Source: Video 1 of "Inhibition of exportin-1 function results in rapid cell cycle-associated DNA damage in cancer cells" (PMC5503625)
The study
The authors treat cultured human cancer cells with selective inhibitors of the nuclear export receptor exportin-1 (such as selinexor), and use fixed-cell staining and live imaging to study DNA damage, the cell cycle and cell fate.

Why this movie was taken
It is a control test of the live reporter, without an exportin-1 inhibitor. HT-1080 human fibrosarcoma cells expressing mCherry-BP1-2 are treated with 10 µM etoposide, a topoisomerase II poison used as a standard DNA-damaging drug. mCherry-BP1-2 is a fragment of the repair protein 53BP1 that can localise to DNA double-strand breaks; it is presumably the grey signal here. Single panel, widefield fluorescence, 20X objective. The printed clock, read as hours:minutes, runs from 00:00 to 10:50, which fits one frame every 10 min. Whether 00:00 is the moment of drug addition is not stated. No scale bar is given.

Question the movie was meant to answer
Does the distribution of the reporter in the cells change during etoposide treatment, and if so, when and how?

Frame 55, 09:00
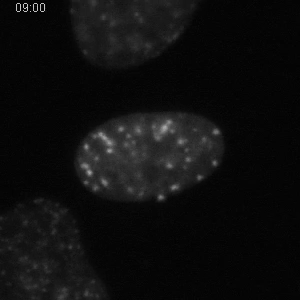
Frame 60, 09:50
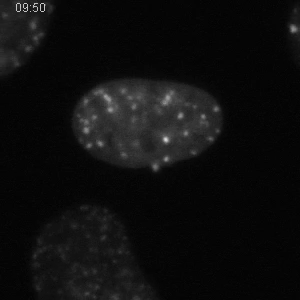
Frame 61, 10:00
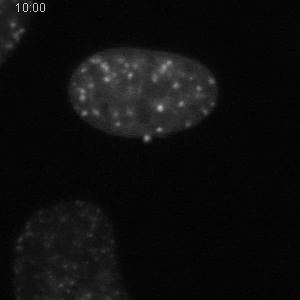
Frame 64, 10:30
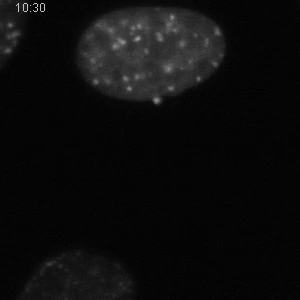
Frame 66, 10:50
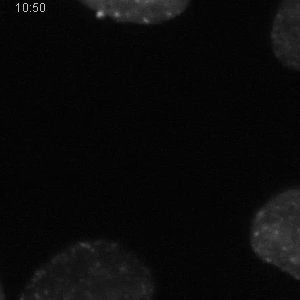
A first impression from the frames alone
A rim focus is displaced outward into a small, persistent, focus-bright protrusion. Seen: at 08:40 two foci lie inside the rim. By 08:50 one sits on the outline, and from 09:50 to 10:30 it lies clearly outside it as a compact bright knob with a smaller focus just inside. It neither detaches nor merges, and it looks more compact and brighter at 10:00-10:30 than at 09:30. It appears soon after the transient roll at 08:20 and during the fast turn. Inference: damaged chromatin may be pushed out in interphase through a weak point in the lamina as a nuclear bud, which would be a route to a micronucleus without mitosis. Alternatives are an edge-on rim focus made visible by the roll, or a separate micronucleus touching the nucleus.

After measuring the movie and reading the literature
A damage-marked knob on one drug-treated nucleus
In one cancer cell given a DNA-breaking drug, a DNA-damage spot that had sat at the very edge of the nucleus for about two hours became a small bright knob sticking out of it, but whether it truly moved out or just came into side view cannot be told.

What this movie cannot decide comes first. It is a single widefield plane of one reporter, with no DNA, lamin or vehicle control, so whether chromatin passed through the lamina, and whether etoposide caused it, is untested. The count is one focus in one nucleus.

The knob itself is there. In 12 of 12 frames from 08:50 to 10:40 the outline bulges 5.8-8.5 px at one damage focus, and in 11 of 12 the centre of the focus lies beyond the local edge. Among 1567 other rim detections, 17 also exceed the 99th-percentile bulge of 4.7 px, so brief bumps are not unique; but with the centre at the edge or beyond, none lasts more than one frame, against 11 linked frames here. "Outside" depends on the edge definition: a looser contour leaves the centre slightly inside, though still outermost.

The start was misread. The first reader saw an internal focus at 08:40 expelled soon after the nucleus rolled. Two of three registrations place the knob within 1 px of an elongated rim focus at 08:10; the third misses by 5.7 px. From 06:40 to 08:10 that focus was already unusually close to the edge, about 1.5 px inside where neighbours sit 4-6 px inside, with an unusual bulge in 7 of 10 frames. This was not yet a clear bud: the centre was inside in 9 of 10 frames, and blur explains about half the bulge. A ledge near the back-projected site at 05:40-06:10 is suggestive.

Then, between 08:40 and 08:50, the centre shifts about 2 px outward, and focus contrast rises from 26-41 before the roll to 59-76 after it in most frames. The two to five neighbouring rim foci do not shift, which favours real movement; the coincidence with roll and defocus favours a bump turning into profile. I hold these nearly equal. A docked micronucleus is less likely, since none approaches from 06:50 on, but earlier docking is possible because small bodies lay beside this cell after mitosis.

The paper uses the movie only to validate the probe and shows no bud in its text, Video 1 page or Supplementary Figure 1. Damage-marked buds after etoposide are known in fixed mouse fibroblasts, which also bear them untreated (PMC10112964), and live interphase budding is known in another line (PMC3206950). The selinexor movies cannot test repetition. What remains is a single live example of a known kind, with an earlier origin than claimed and an undecided mechanism.

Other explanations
1) New extrusion of a previously ordinary internal focus at 08:40-09:50 (first reader's version): about 0.06. For: the 2.2 px step at frames 53-54. Against: focus already within about 1.5 px of the edge since 06:40, where neighbours sit 4-6 px inside.
2) Separate micronucleus docked on the nucleus: about 0.10. For: small free bodies near this cell after mitosis (frames 9-20) and near the neighbour at frames 39-41. Against: none seen near the rim in frames 42-54 at gain 8; free bodies after mitosis look dimmer and larger. Docking before 06:40 is not excluded.
3) Focus inside a smooth intact outline, blurred outward: about 0.05. Against: 11 of 12 centres beyond the edge; a 6-7 px bulge needs a centre about 2-3 px outside in simulation. For: frames 54-57 are within about 1 px of what a bright point at or just beyond the edge gives, so no resolved bud shape is shown.
4) Display or compression artefact: about 0.02. Against: 12 consecutive frames while the nucleus moves.

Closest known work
Nearest, opened: PMC10112964 (passages). Etoposide-treated MEFs bear nuclear buds with gammaH2AX damaged DNA. Same: etoposide, damage-marked bud. Differs: mouse primary cells, 120 uM for 2 h, populations of stained cells. Its reported rise in bud frequency right after damage was not significant (15.09 to 19.43%, P=0.3362), and untreated cells have buds, so etoposide causation cannot be assumed here.
PMC3206950 (opened, passages): live interphase budding through lamin B1 breaks coupled to membrane blebbing in COLO 320DM; minutes timescale, serum or camptothecin, lamin shown.
PMC7502055 (opened, passages): live etoposide-induced micronuclei in HeLa H2B-GFP; separate micronuclei, no 53BP1 marker.
Openings only, not opened: PMC3078113 (gammaH2AX-uniform micronuclei), PMC12669966 and PMC11988277 (nuclear blebs).
Left as new: following one 53BP1-fragment focus, live, from the rim to a knob in an etoposide-treated HT-1080 cell (n=1).

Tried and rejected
Outline fit by polar Fourier failed where nuclei touched (frames 40-41). Its milder values put the knob centre slightly inside the fitted edge (-0.3 to -2.8 px in frames 54-64) because the threshold contour lies further out, so 'outside' depends on the edge definition; the knob is still the outermost focus in each of those frames. First local measure scattered by 1-3 px with baseline choice; repeated with a null. Registration 42->41 failed (cc 0.33), redone with separated nuclei (cc 0.94); that chain differs from my hand-chosen positions by up to about 5-6 px in frames 40s, and before frame 25 is suggestive only. A check's contrast and ranks are unusable for the focus in most frames (-inf, script fault) and its excess flux is confounded by protrusion. My first filing said that the bud clearly existed before the roll and that no other rim focus behaved like it; the second had not been tested, and both are now narrowed by a check.

